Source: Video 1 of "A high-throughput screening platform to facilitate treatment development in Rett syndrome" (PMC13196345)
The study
The authors turn human pluripotent stem cells, with or without MECP2 mutations that cause Rett syndrome, into astrocytes, screen drugs and siRNAs for effects on mitochondria, and test selected hits with further assays, including calcium imaging.

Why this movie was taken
It belongs to the comparison of spontaneous cytosolic calcium activity in untreated mutant and wild-type control astrocytes. The file has no caption, and the text cites Videos 1 and 2 together, so whether this one is mutant or wild type is unsure; the line is probably R294X patient iPSCs or their gene-corrected control. Live cultured astrocytes are loaded with Fluo-4, a dye that brightens when calcium rises (excited at 488 nm). It is a single panel in false colour, apparently blue for low and red for high signal; no colour key is given. No stimulus is described. The printed clock runs from 00:00 to 04:25, apparently min:s, about 1 s per frame, although the methods state one frame every 2 s. Scale bar 100 µm.

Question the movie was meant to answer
Does cytosolic calcium change in these unstimulated astrocytes, in which cells, how strongly and how often?

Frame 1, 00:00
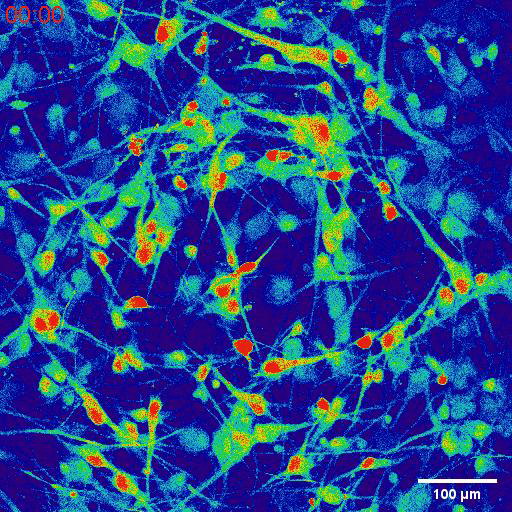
This is a network of human astrocytes derived from pluripotent stem cells, and the question is whether their cytosolic calcium changes without any stimulus. Astrocytes are not known for firing neuron-like action potentials, but they do signal with calcium. In other astrocyte preparations, IP3 receptors release it from the endoplasmic reticulum, channels in the plasma membrane let more in, and SERCA and membrane pumps clear it over seconds to tens of seconds. Gap junctions and released ATP can pass the signal to neighbours. Loss of MECP2 function might alter any of these steps, but the genotype here is uncertain.

At the start, the cells differ widely in Fluo-4 signal. Compact somata, often clustered where processes meet, are brightest, and several are at the top of the scale, so further rises there could be hidden. Long, thin processes link these clusters, giving possible contact routes, while broad, flat cells between them are dim. Such varied shapes suggest mixed maturity or cell identity.

Because Fluo-4 is read at a single wavelength, thick cell bodies and uneven dye loading also brighten cells. A bright soma may therefore be at rest, stressed or mid-transient; only a change within the same cell over time will show activity.

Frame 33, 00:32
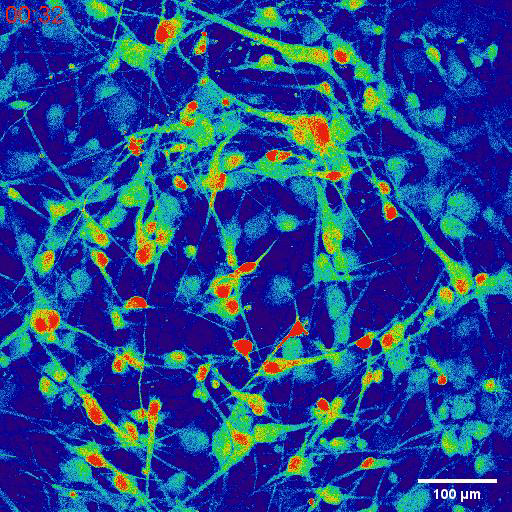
Unstimulated cells do raise their cytosolic calcium here, but sparsely and without synchrony. The clearest case is one small soma just above the elongated bright cell in the lower middle: its Fluo-4 signal was moderate at the start, climbs between about 00:21 and 00:27, and is at the top of the scale by 00:32. Its thin processes brighten too, so the rise involves much of the cell. Release from the endoplasmic reticulum, calcium entry, or both could drive it. Its neighbour was already saturated, so any spread there would be hidden. A very small soma near the upper left edge rises from about 00:25. Other cells were active before recording began: a small round cell at the left edge peaks at about 00:03 and has gone dim by 00:20, and a long, thick cell at upper right starts high and begins to lose signal after about 00:22.

Fine processes also light up briefly. One in the centre flashes near 00:05. One at upper right lights midway along at 00:08 and spreads both ways over roughly 150 µm by 00:13; each dims again within about 5–8 s. A signal that grows outward from one point suggests regenerative release or entry along the process; neurite-like cells in the culture are a possible source. Most bright somata stay steady, so brightness alone does not mark activity.

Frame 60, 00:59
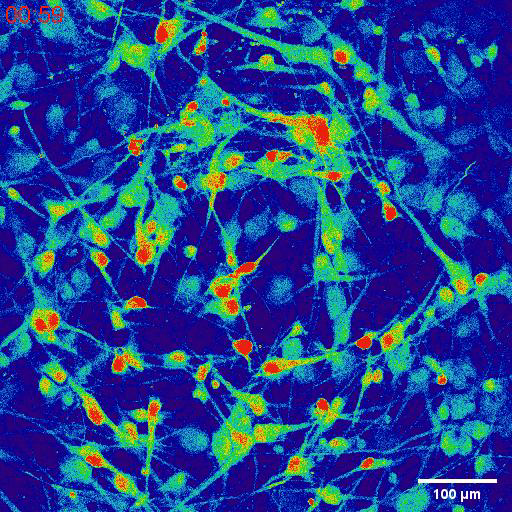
The small soma in the lower middle now clears its calcium, so its rise was a reversible transient rather than lasting overload or dye leakage. It stays at the top of the scale until about 00:46, shrinks to a small bright core by 00:50, and is only moderate by 00:59, its processes dimming with it. Sustained release or entry probably held the plateau, although display saturation hides its true shape; SERCA and plasma-membrane pumps or exchangers then probably outpaced supply. Nearby unsaturated cells show no matching wave, so the event appears largely confined to this cell.

The long, thick upper-right cell clears too, more slowly: its body and main process fall from near the top of the scale to a low, green-equivalent level without any display jump, about halfway by 00:40 and nearly settled by 00:59. This probably is the recovery of a transient that began before the movie, since most somata remain steady and general bleaching would dim them as well. The tiny soma near the upper left edge peaks at about 00:36 and is back down by 00:50.

Fine processes keep signalling independently. One crossing the upper-left cluster flares at about 00:41 and fades by 00:50; another near the bottom edge brightens around 00:46–00:50, then weakens. At 00:59 a thin process at right is lit, and the small round cell at the left edge, barely visible at 00:54, is bright again.

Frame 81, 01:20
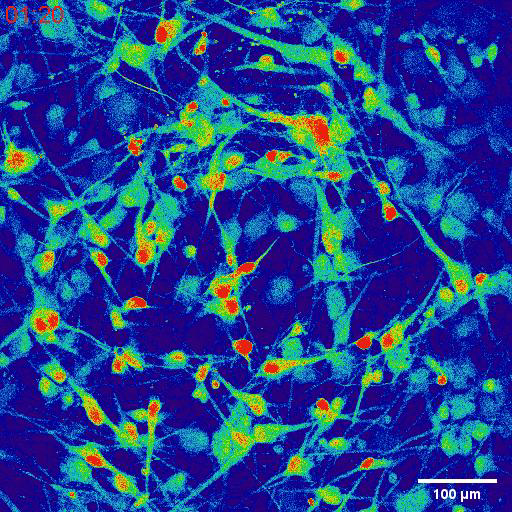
A second strong somatic transient now starts, in a broad, dim cell at the left edge. It stays near baseline through 01:16; at 01:19 calcium rises first in its upper process and the adjoining pole, and by 01:20 the front has crossed about 30 µm into the soma, whose centre reaches the top of the scale while the far, inner edge is still low. A front that starts at one end and crosses the cell within a second or two suggests regenerative calcium release, probably through IP3 receptors, with entry possibly contributing. It also shows that the dim, flat cells hold enough dye to report activity, so their low signal reflects a quieter or thinner cell rather than failed loading.

The small round cell just above it peaked twice, at about 00:58 and 01:07, and is fading again. The broad cell's wave begins on the side nearest to it, so ATP or a gap junction might have carried the trigger. But some 12 s separate the second peak from the wave, and the same round cell peaked near 00:03 without any such response, so coincidence is equally plausible.

The lit process at right persists past 01:10 before fading, outlasting the earlier 5 s flashes. By 01:20 two other fine processes, at upper left and right of centre, light up. Most somata stay steady.

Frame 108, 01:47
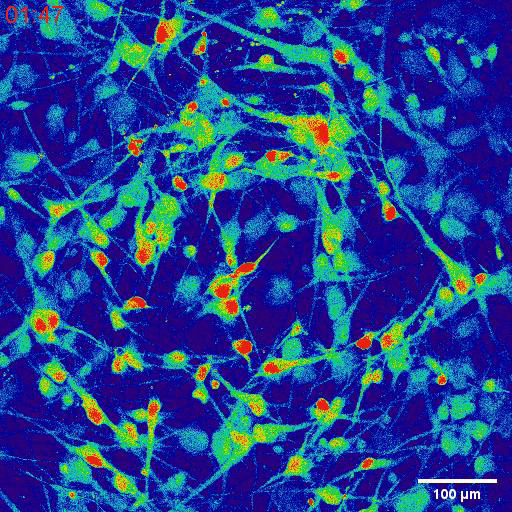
The broad cell at the left edge goes through most of a calcium transient: the wave reaches the inner edge of the soma by 01:22, much of the soma is saturated at 01:24, the signal starts to shrink by 01:29, is moderate by 01:38 and is still slightly raised at 01:47. The rise took about 2 s and half the fall nearly 20 s, as expected if a burst of release is followed by slower clearance through SERCA and plasma-membrane pumps. The signal lingers longest on the inner side of the soma. Bordering cells do not follow, so there is still no sign of a spreading wave between cells. The small lower-middle soma that fired near 00:27 rises again, more weakly, peaking at about 01:30 and fading by 01:40, so one cell can signal again within about a minute. A small, previously invisible cell at the right edge lights from about 01:38.

A long process crossing the left-hand cluster lights in sequence: its upper end by 01:26, its middle by 01:28–01:29 and its lower end by 01:31, covering roughly 200 µm before it is gone by 01:40. About 7 s for that length, some 30 µm/s on average, is far too slow for a conducted action potential and fits stepwise regenerative calcium release better, though two overlapping processes could look similar. The upper-left process that was lit at 01:20 flares again, more weakly, at 01:42, showing that individual processes can fire repeatedly. A broad cell in the left-hand cluster brightens modestly by 01:47, perhaps a new transient.

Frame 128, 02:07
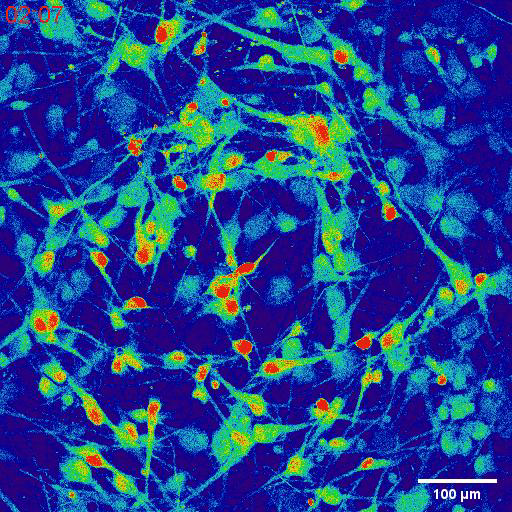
A new somatic calcium transient begins in a broad cell near the lower left corner, beside a saturated soma. It is flat until 02:00, then climbs most of the way to its new level within about 6 s and is clearly raised at 02:07. This onset is slower than that of the left-edge broad cell but still suggests active release or entry rather than drift. The saturated neighbour could hide a linked response.

Other cells repeat or finish their signals. The small round cell at the left edge fires once more, peaking at about 01:52 and fading within some 10 s. The broad cell just below it, still recovering, settles to baseline without answering, which weakens the idea that the round cell triggered its wave. The small right-edge cell peaks near 01:49 and clears by about 02:07, and the cell in the left-hand cluster peaks near 01:51 and partly recovers.

Fine processes flash in between. One crossing beside the small paired somata right of centre lights by 01:50 and has largely faded by 01:54. Another, extending from the cell column right of centre, lights at 02:00 and is faint by 02:07; it is the one that was lit at 01:20. A thin process holds little cytosol relative to its membrane, so a small calcium entry can raise its concentration sharply and pumps can clear it quickly. These processes may belong to astrocytes or to neurite-like cells. The changes remain scattered, giving no evidence of a network-wide wave.

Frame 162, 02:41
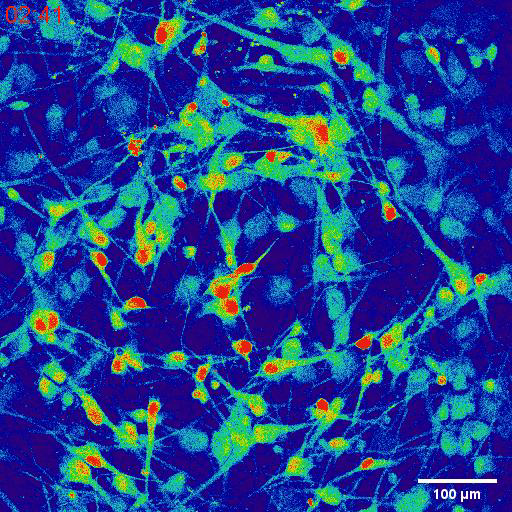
The broad cell near the lower left corner holds its calcium up beside its saturated neighbour. Its fast climb ends in a plateau by about 02:12, and a second, smaller rise brings it to a peak near 02:41, so release or entry is being sustained or renewed for more than half a minute. No other soma makes a large transient in this interval. The tiny soma near the upper left edge that rose in the first minute is raised again around 02:02–02:25, and the broad cell in the lower middle loses some signal.

Elsewhere activity stays mostly in fine processes, and successive flashes recruit different ones. A short process near the upper left edge lights by 02:13 and is dimmer by 02:18. A horizontal one above the left-hand cluster lights along roughly 100 µm within about 2 s around 02:13 and has faded by 02:24, when a diagonal process nearby is lit. Such spread could be regenerative release running along the process or near-simultaneous entry; at this sampling they cannot be told apart. The process leaving the cell column right of centre flashes again at about 02:36, its third time since 01:18, and a vertical process at upper right lights by 02:35 and is fainter at 02:41. Activity remains local, without a shared rhythm.

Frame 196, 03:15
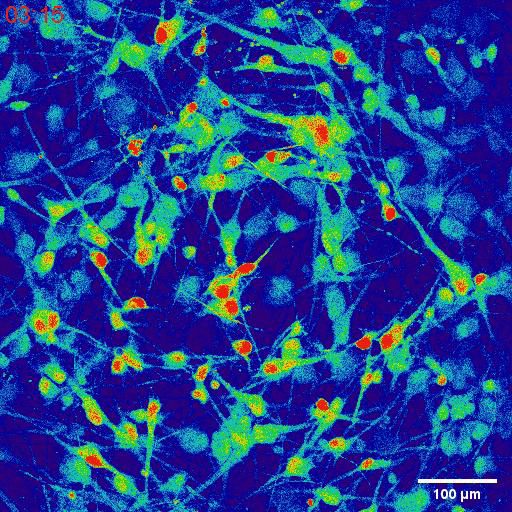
One thin process now carries the longest calcium wave so far. It is dark at 02:58; the signal appears at about 03:00 near the cell column, in the middle of the process, and then runs outward in both directions, reaching the central cluster on one side and nearly the elongated soma on the other by 03:08. It covers roughly 300 µm in all, moving at about 25 µm/s one way and 17 µm/s the other, and its middle fades by 03:15. These speeds are close to those measured for waves between cultured astrocytes, 9–23 µm/s (PMC5640625), and far below those of conducted action potentials. A start in mid-process and a slow two-way front therefore favour regenerative calcium release along the process over electrically driven entry. Its beads brighten most, like varicosities on an axon, so a neurite-like cell remains possible, though this movie has no marker to confirm identity. Somata along its path show no large response.

A separate, shorter process beside a small central soma flashes at 02:58 and fades, and the process leaving the cell column flashes again near 03:05.

The raised broad cell near the lower left corner returns to baseline by about 03:06, ending a transient of about a minute. An oval soma directly below the small lower-middle soma climbs slowly from about 02:43 and is bright by 03:12, while the small soma itself stays low. One soma at lower right rises modestly into saturation by 03:09.

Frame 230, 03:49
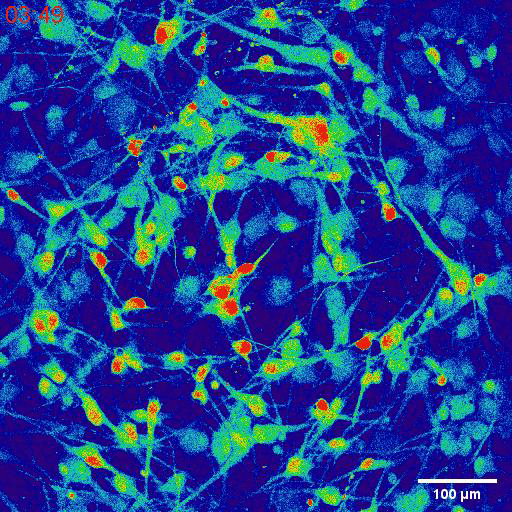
A new large somatic calcium transient begins, the first since the broad lower-left cell rose at 02:01. A small soma at the left edge, moderate through 03:29, climbs over about 10 s, has reached the top of the scale by 03:38 and stays there at 03:49. This onset is slower than the 2 s wave in the broad left-edge cell, and the plateau of at least 11 s suggests release sustained by calcium entry, as proposed for the first cell. Its immediate neighbours stay near their earlier levels, so spread remains undetected. The oval soma in the lower middle stays raised but has begun to clear.

Fine processes keep firing one after another. The 300 µm signal is gone by 03:21, when a beaded process above the central cluster flashes; by 03:26 it too has faded. Others light near the upper right at 03:32 and beside the central cluster at 03:43. At 03:49 the process leaving the cell column is lit yet again. It has now flashed at about 01:18, 02:00, 02:36, 03:05 and 03:49, every 30–45 s, each time with a rise of a second or two and a fall of several seconds. Such recurrence at one site, with unresponsive somata, favours a local pacemaker within the process or its unseen parent cell, perhaps a store that refills and releases again, rather than signals spreading from neighbouring astrocytes.

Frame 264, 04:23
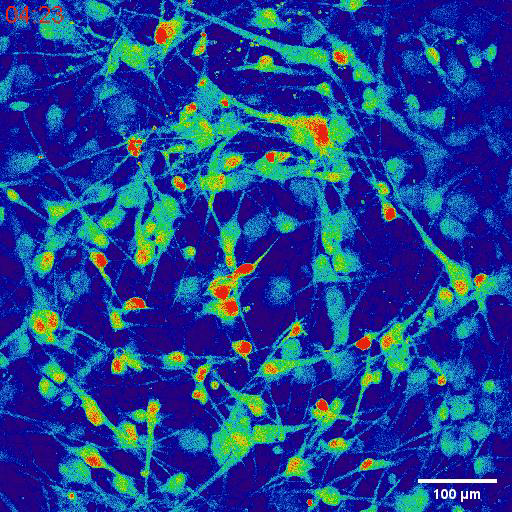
Calcium clears from one soma as another begins a transient, so somatic activity stays local and out of step. The small left-edge soma leaves saturation after about 04:00 and is moderate by 04:23: a reversible plateau of roughly 20 s or more. Meanwhile the small soma in the lower middle rises around 04:03–04:06, saturates in part by 04:12–04:17 and starts to dim by 04:23. It is the cell that fired first near 00:27 and again, weakly, near 01:30; this third rise is also weaker than the first. Its intervals of about one and nearly three minutes show irregular refiring, presumably once its stores have refilled. The oval soma just below it clears to its early level by about 04:10.

A beaded process beside the cell column lights at 03:53, spreads about 100 µm toward the right by 03:57, more weakly the other way, and is dark by 04:06. It follows the 300 µm wave's route and starts from nearly the same stretch, so the same process probably refired about 53 s later, again at around 25 µm/s on the stronger side. A repeated starting point suggests a local site where release begins easily. Others flash at upper right at 04:06 and across the upper-left cluster at 04:12.

Overall, unstimulated calcium activity here means infrequent somatic transients, from seconds to about a minute long, and frequent brief process flashes, some perhaps not astrocytic, with no network wave detected.

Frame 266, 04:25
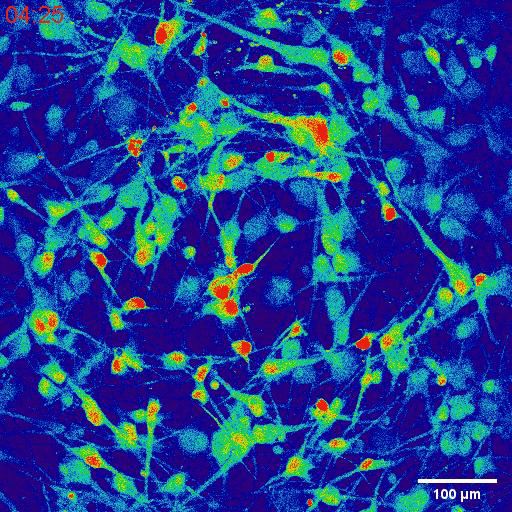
The network is still active as the recording ends. A slender soma just below the large saturated cell in the upper-central cluster begins a new calcium transient: its Fluo-4 signal is moderate at 04:23, higher at 04:24, and partly at the top of the scale by 04:25, with its leftward process brightening too. A rise within 2 s across soma and process suggests rapid release or voltage-driven entry; its peak and decay fall outside the movie, so its duration is unknown. Unsaturated neighbours do not follow, but the large cell above could hide a response.

The small lower-middle soma that fired around 04:12 keeps dimming, consistent with continued calcium clearance. A short process running from a small soma toward the broad lower-central cell lights by 04:25, another local flash. Most somata stay steady, so activity remains sparse and unsynchronised to the end; without the genotype, this cannot be assigned to mutant or control cells.

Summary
These stem-cell-derived cells keep resting cytosolic calcium under control and occasionally let it rise without a stimulus. Somatic transients are infrequent and out of step. A small lower-middle soma rises from about 00:21 to 00:27, clears by 00:59, and fires again, more weakly, near 01:30 and 04:12. A broad left-edge cell lights at 01:19 from one end to the other in about 2 s and is nearly recovered by 01:47. A small round cell above it peaks at about 00:03, 00:58, 01:07 and 01:52. A broad lower-left cell is raised from about 02:01 to 03:06, an oval lower-middle soma from about 02:45 to 04:10, and a small left-edge soma saturates from 03:38 to about 04:00. A long upper-right cell is recovering during the first minute, and a slender upper-central soma is rising at 04:25. Fine processes flash far more often, typically for about 6 s. The longest signal starts mid-process at 03:00 and runs both ways over about 300 µm by 03:08, and probably the same process refires at 03:53. In other astrocytes, IP3-receptor release and membrane entry raise calcium, and pumps clear it; which operate here is untested. No network-wide wave was detected, although saturated cells could hide responses.

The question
The movie partly answers the question. Calcium clearly changes without a described stimulus: compare the left-edge broad cell at 00:00, 01:20 and 02:07, and the small left-edge soma at 03:49 and 04:25. Around ten cells show clear somatic transients in 04:25, most once, a few repeatedly, lasting from under 10 s to about a minute. Process flashes are several times more numerous. True amplitudes remain unknown because the display saturates and Fluo-4 is not ratiometric. Without markers, some active processes may not be astrocytic. In an earlier study of R294X iPSC astrocytes, 30% of mutant and 18% of wild-type cells were spontaneously active (PMC5902163). The paired Video 2 shows about four times as many large local rises on its display scale, but its field is denser and brighter, so this does not reveal which genotype is here. Uncertain genotype and a single field prevent any mutant versus wild-type conclusion, and the conflicting frame intervals make rates and speeds provisional: at 2 s per frame, durations would double and speeds halve.

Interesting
First, long, beaded processes carry slow calcium waves and refire while somata along them stay quiet (03:00–03:08, 03:53–04:06). The waves start at nearly the same mid-process stretch and mostly move at about 15–30 µm/s. That is close to waves between cultured astrocytes (9–23 µm/s, PMC5640625) and far too slow for conducted action potentials, so I favour regenerative store release. Another process beside the cell column flashes every 30–45 s from 01:18 to 03:49. Whether these belong to astrocytes or contaminating neurons is open; beading suggests neurites, but only weakly. IP3- and ryanodine-receptor block, tetrodotoxin, then GFAP and TUBB3 staining of the same field, would test this.

Second, somatic transients differ in shape: the left-edge broad cell rises in about 2 s and decays, the small somata take several seconds and hold plateaus, and the lower-left and oval cells stay raised for about a minute. This could reflect different balances of store release and entry, but confidence is low with so few events and clipped peaks. In R294X mutant astrocytes elsewhere, spontaneous activity persisted without external calcium (PMC5902163), pointing to the endoplasmic reticulum. Calcium-free medium and unsaturated imaging would show which cells here need entry.

Third, resting signal drifts unevenly. Many cells dim gradually, as bleaching, dye loss or focus drift would produce, but a small soma left of the broad lower-middle cell climbs steadily from 00:00 to 04:25. Bleaching alone cannot brighten a cell, so resting calcium may be creeping up there, though focus remains plausible. The long upper-right cell is different: it falls mainly between 00:22 and 01:00 and then drifts little, which looks like a transient ending. Ratiometric imaging with z-stacks would separate these.

